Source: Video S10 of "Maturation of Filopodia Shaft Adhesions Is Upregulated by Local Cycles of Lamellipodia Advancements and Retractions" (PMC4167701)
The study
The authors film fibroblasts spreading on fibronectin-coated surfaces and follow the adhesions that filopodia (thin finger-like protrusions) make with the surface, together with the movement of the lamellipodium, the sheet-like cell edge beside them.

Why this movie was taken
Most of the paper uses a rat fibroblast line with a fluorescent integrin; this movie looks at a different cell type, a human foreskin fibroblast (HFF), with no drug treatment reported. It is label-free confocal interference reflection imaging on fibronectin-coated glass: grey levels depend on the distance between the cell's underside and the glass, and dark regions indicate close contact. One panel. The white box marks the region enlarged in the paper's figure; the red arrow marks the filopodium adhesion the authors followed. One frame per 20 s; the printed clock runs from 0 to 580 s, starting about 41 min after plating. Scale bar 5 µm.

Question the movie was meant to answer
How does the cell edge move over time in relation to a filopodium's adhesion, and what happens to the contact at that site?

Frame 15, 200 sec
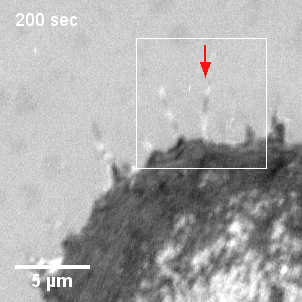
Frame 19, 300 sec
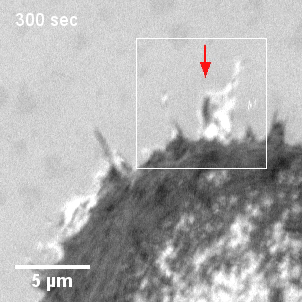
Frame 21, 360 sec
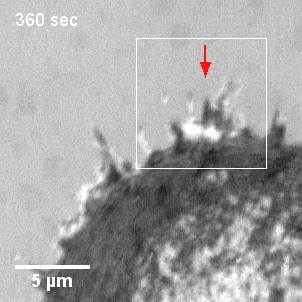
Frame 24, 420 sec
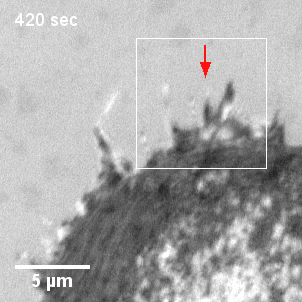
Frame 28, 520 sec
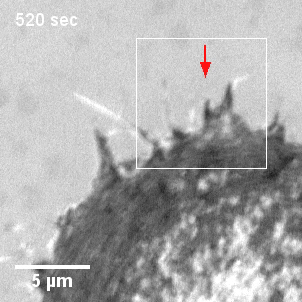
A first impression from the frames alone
The sheet advances above the glass, falls back partway, then attaches outward from the filopodium's contact. Frames show bright, raised membrane spreading at the filopodium's base by 260 s, surging just past the contact's outer end by 300 s, and dropping back by roughly 0.8 µm by 320 s. Close contact then spreads sideways from the arrowed contact while a separate dark wedge grows from the old margin. Bright membrane stays between the two at 360 s and mostly settles by 420-520 s. Attachment therefore starts at two places and leaves an arch between them, so it does not proceed continuously behind the front. Inference: the filopodium contact acts as a second nucleation site for cell-glass apposition, and protrusion and attachment are separable steps with some of the reach sacrificed.

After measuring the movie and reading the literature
Cell edge overhangs glass, then settles from two places
In one event in one spreading human fibroblast, thin membrane shot out apparently raised off the glass beside a finger-like contact, and the dark signal of close contact then grew both sideways from that contact and outward from the old cell edge.

What cannot be settled comes first. One wavelength cannot tell true contact from a higher dark fringe, no integrin is labelled in this cell, and the contact was not removed. The seeding role the first reader proposed is therefore untested, and the one comparison available does not support a special role.

What is seen is one event in one cell. A filopodium contact appears by 200 s and lengthens inward to 1.8 µm by 300 s. From 240 s bright, probably raised, membrane grows around it, reaching 2.24 µm2 at 300 s. By 320 s dark signal is extending in two places, a wing beside the contact and a wedge from the old margin, separate at 5 of 5 thresholds and joined at 5 of 5 by 360 s. About 70% of the wing stays dark to 540 s. So the fibroblast's sheet seems to move out first and come down afterwards.

Two parts of the first account need correcting. The drop-back of 0.7-0.9 µm affects only about 0.8 µm of front, may partly be a bent filopodium, and matches the retractions the authors report, 0.9±0.5 µm. The arch at 360 s is not mainly old membrane: 14% of it was bright at 320 s, and most is a fresh overhang on the contact's other side.

Several measurements go against a seeding role. New dark pixels favoured the contact at one step of four (134 v 54 at 280 s) and the margin at 320 s (112 v 247). A flank edge without an evident contact also overhung and settled. Settling looks faster beside the contact for pixels bright at 300 s (79% v 44% dark at 500 s), but for pixels bright at 280 s the flank is ahead by 440 s (84% v 45%). The new wing and wedge start much paler than the settled interior, and one dark patch brightened again before darkening.

S9, the only other height-sensitive movie, shows a lifted pocket behind one dark contact at 390-450 s, later dark. It does not show the contact preceding the sheet.

The paper's Fig S4D skips 300 to 560 s. Its kymograph shows the bright spike, dark band and pocket, but reads them as advance then pause. Among papers I opened, the source is nearest; the protrusive zipper model separates protrusion from attachment in general. What is left as new is a two-place start in one event: a small case of a known behaviour.

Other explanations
1. Single-wavelength fringe ambiguity (about 25% as main cause; certain to contribute). 458 nm light gives dark fringes about every 170 nm of height (calculated), so dark and bright patches may be tilt of a ruffle. For: dark patches reverse and start pale, saturation, multiple fringes in S9 overhangs. Against: most wing pixels stay dark for minutes.
2. Ordinary protrusion-retraction cycle (about 70% for the drop-back alone; compatible with the main explanation). For: HFF retractions in the paper are 0.9±0.5 µm over 29±15 s, against 0.7-0.9 µm within 20 s here. Against: only part of the front drops.
3. The 300 s overshoot is a bent non-adherent filopodium tip (about 35% for the overshoot alone). For: thin strip continuous with a filopodium; Fig S4A marks such tips. Against: bright membrane behind part of it.
4. Ordinary inward lengthening and widening of the filopodium adhesion, with the sheet merely laid beside it (about 30%). For: the contact lengthened 0.40 -> 1.80 µm from 200 to 300 s. Against: width grew 0.54 µm in one 20 s step; length meanwhile dipped to 1.67 µm.
5. Settling is the same at any edge and the contact is only a bystander (about 50% for the contact's role). For: the flank edge settles too, with no consistent speed difference. Against: the wing is separate from the margin at 320 s.
6. Lamp or display step at 320 s (<5%): removed by normalisation; no drift.

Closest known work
Nearest: PMC4167701 (opened; the source): same cell and event, advance then pause at the contact, with the bright spike, dark band and pocket visible in its kymograph. Left as new: only the description of two separate dark starts in one event.
PMC9455874 (opened, passages): neutrophil spreading model; protrusion drives advance and membrane attaches at discrete sites. Same separation of the two steps; a model, another cell, no filopodium contact.
PMC7281675 (opened, passages): platelets, interference reflection maps of local attachment and detachment, filopodia before lamellipodia; no pocket between contact and margin reported in the passages read.
PMC3791455 (opened, passages): filopodium contact with a bacterium, then local lamellipodium protrusion; not cell-glass settling.
PMC2639383 (opened, passages): Arp2/3 in filopodia of spreading cells; no height data seen in the passages read.
PMC6992375 (opened, passages): confocal interference reflection theory, used for the fringe caveat.
From memory, untested: older interference-reflection work on fibroblast lamellae (Izzard and Lochner), in which raised lamella comes down and contacts form under it.

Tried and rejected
Drift, lamp step and repeated frames as the cause: rejected. The 360 s arch as leftover raised membrane: rejected for most of it. Every new dark patch as attachment: rejected, patches reverse. Need for a filopodium contact: not upheld, a flank edge also overhangs and settles. Faster settling beside the contact, claimed in my first draft from pixels bright at 300 s: withdrawn, since 280 s and 260 s pixels give mixed or opposite results. Threshold dependence of the two starts: none at five levels. Innermost dark-margin tracking jumps once pockets appear and was not used. S1, S3, S8 could not test height. Searches 21-23, 25-28, 33, 34 gave no direct report, but older work is often outside this collection.

